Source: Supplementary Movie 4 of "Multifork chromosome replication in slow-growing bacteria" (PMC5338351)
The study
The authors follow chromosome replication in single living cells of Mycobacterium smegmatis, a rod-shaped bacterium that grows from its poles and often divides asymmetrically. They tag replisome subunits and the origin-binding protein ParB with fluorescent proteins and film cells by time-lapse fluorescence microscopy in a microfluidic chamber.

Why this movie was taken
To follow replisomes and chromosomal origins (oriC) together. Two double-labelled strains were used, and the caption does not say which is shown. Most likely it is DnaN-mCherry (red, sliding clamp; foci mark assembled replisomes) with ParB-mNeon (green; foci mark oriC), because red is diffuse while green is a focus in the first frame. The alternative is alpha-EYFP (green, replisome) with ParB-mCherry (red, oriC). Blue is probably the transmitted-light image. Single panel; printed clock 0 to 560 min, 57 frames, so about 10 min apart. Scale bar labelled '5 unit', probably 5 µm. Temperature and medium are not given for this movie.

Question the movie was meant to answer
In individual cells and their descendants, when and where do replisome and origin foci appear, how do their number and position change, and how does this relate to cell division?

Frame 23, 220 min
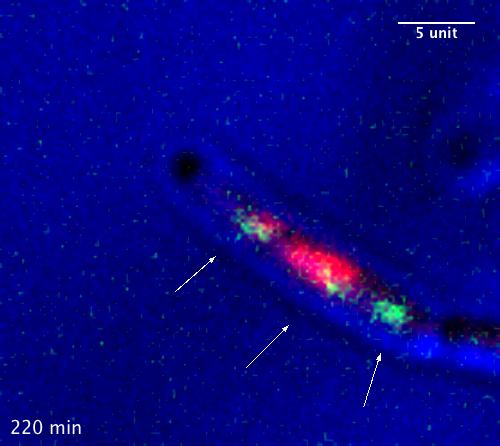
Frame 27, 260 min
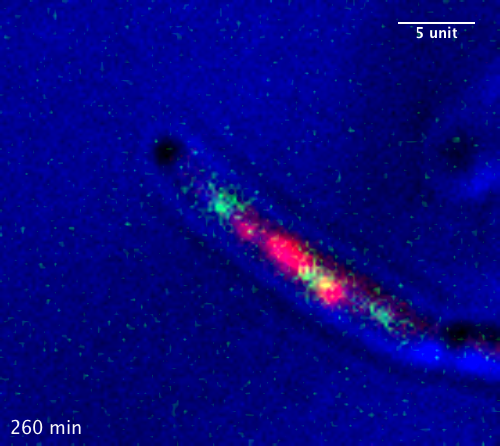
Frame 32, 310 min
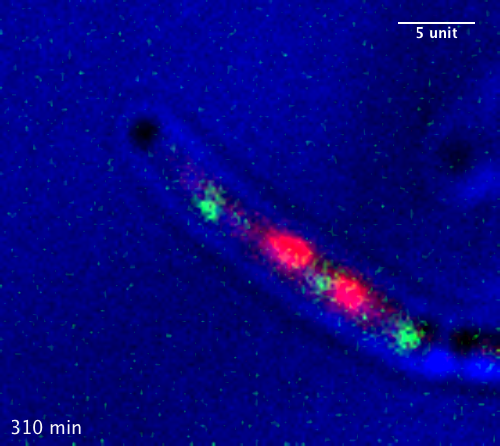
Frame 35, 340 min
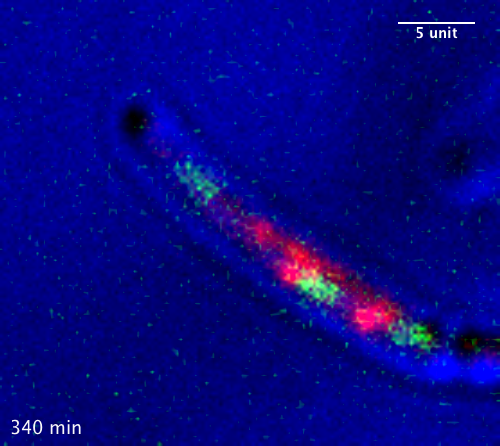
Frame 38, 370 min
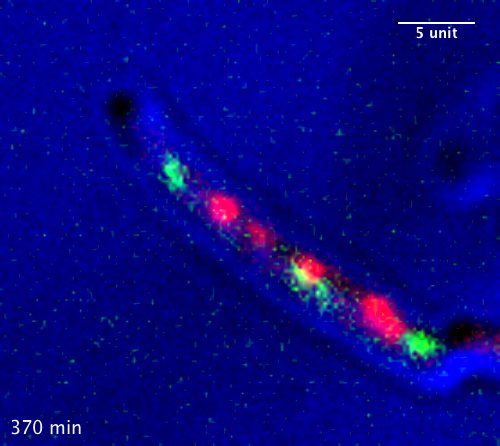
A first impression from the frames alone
One of three origins stays silent while both outer origins fire again. Seen: three ParB foci from 190 min. Both outer foci gain DnaN at 460-470 min and split by 480 min, but the middle focus stays a single cluster to 560 min. Inference: if middle and distal ParB are sisters from a recopied origin, they are about the same age and share one cytoplasm, yet only one refires. Initiation licensing would then depend on position or on origin state (local DnaA, a sequestering factor, nearby forks, distance from a pole), not on cell size alone. Alternatives: the middle focus holds sisters that never separate, or it is a ParB cluster detached from a functional oriC. Known: initiation is usually thought to be coordinated among origins in one cell. One cell only.

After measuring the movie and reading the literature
Only one of two sister origins refires
In one mycobacterial cell with three chromosome origins, the two outer ones started copying again while the middle one was not seen to do so before filming ended, which is one more instance of the uneven restart that this paper already describes.

This rests on one cell, cut off at its last frame, with no origin label other than ParB. Why the middle origin stays silent cannot be tested here, and the one comparable daughter cell in another film behaves differently.

Mycobacterium smegmatis sometimes restarts chromosome copying before the previous round ends. The first reader saw that, in a cell with three origins, both outer ones fired again while the middle one stayed silent.

The description holds. The single ParB focus splits at 150-160 min on the printed clock, and the right-hand product splits again by 190 min into a middle and a right focus. At 460-470 min the right focus gains strong DnaN, and at 470 the left does; both are two foci by 480. The middle focus stays single in 9 of 9 frames from 480 to 560, with little DnaN on it. DnaN does lie on it at 460, but the same happened in 9 of 27 earlier frames without a lasting split, as neighbouring replisomes passed.

The meaning changes. The left origin fires as its own replisome disappears, which looks like an ordinary round. The sharper contrast is between middle and right, inferred to be sister origins on one partly copied chromosome. A replisome persists between them after the right one refires, so their shared round was probably unfinished.

The paper reports this kind of event: in 90% of reinitiating cells only one of two sister origins is duplicated again, with competition for limiting factors suggested. Figure 2c is this same cell, and its 165 min panel shows DnaN on left and right origins but not the middle. Its times imply that the movie clock runs twofold slow, against the legend's 10 min interval, so the silence lasts about 50 real minutes. Figures 1 and 3 and Supplementary Figure 1 do not time individual origins.

In Movie 5, the only other film with labelled origins, the one two-origin daughter followed loses its shared replisome and then gains replisome signal at one sister at 280 min and at both at 290, the septum-side one first. So asymmetric refiring after division is seen in 1 of 2 such daughters, and a position rule gains no support.

The best reading is asynchronous refiring of sister origins, already in the paper. The middle origin may simply have fired after filming stopped. Whether the left origin shared cytoplasm with the others is open: the authors draw two cells from clock 460, the pixels show a clear step only from about 500. What is not in the text is the next-generation refiring of one sister, a small extension from a single cell.

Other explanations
1. M is only later than R and would fire after the film ends (about 50%; compatible with the best explanation, which needs only asynchrony). For: the film ends with the M-R replisome present; in Movie 5 two sisters waited until their shared replisome went, then both fired within 10 min. Not testable: no later frames.

2. M initiated at 460 and its sisters stayed together (about 10%). For: DnaN on M in the frame when R gains it. Against: 9 of 27 earlier frames show the same overlap without a split; red at M is 11-50 in 9 of 9 frames from 480; L and R split within 20 clock min.

3. M already holds two unresolved origins (about 8%). Against: size and green like single foci. Needs an independent locus, not available.

4. The focus near M after 460 is M's own replisome and the M-R round had ended, so that R's refiring is an ordinary round (about 10%). For: two red peaks near M at 460 and an elongated one at 470. Against: the focus settles at x 348-353 by 480-510, about 57 px from M at 480.

5. M is a ParB cluster detached from oriC (about 2%). Against: M separates and moves like the others; nothing tests it directly.

6. Artefact of focus, bleaching or repeated frames (below 3%). Against: all three foci are visible together; no repeated frame in 56 pairs.

1 and 3 can overlap with other readings, so these do not sum to 100%.

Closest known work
Nearest: PMC5338351 (source, opened). Same cell and same kind of event, one of two sister origins refiring. Left as new: only that in the next generation R refires and M does not for about 50 real min, in 1 cell.

PMC5871693 (opened, passages): review of the mycobacterial cell cycle; repeats the 11% multifork figure and notes ParB re-splitting before division ranges 0-75% between studies and was not seen with a FROS ori reporter, a caution for ParB-only counts.
PMC5461407 (opened, passages): Corynebacterium glutamicum starts both origins around the same time, the opposite.
PMC6275241 (opened, passages): review; multiple Streptomyces coelicolor chromosomes start replication asynchronously.
PMC6478999, PMC3480399 (abstracts only): polyploid cyanobacteria replicate one or a few of many copies, or duplicate asynchronously.

None of the passages read describes a silent middle origin between two firing outer ones.

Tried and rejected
A kymograph on a fitted centre line was good to about 450 min, then lost L; foci were tracked frame by frame instead. The first tracking table was cut off at 400 min and over-split noisy foci. Green intensity as an origin count was judged weak because the display is saturated. Transient double peaks in M and L at 370-390 min were not counted as splits because they rejoin. The 460 min DnaN on M as a sign of initiation was not upheld: the same overlap occurs in 9 of 27 earlier frames. Whether L shared cytoplasm with M and R at firing is left open: authors mark division at clock 460, pixels show a clear step from about 500.

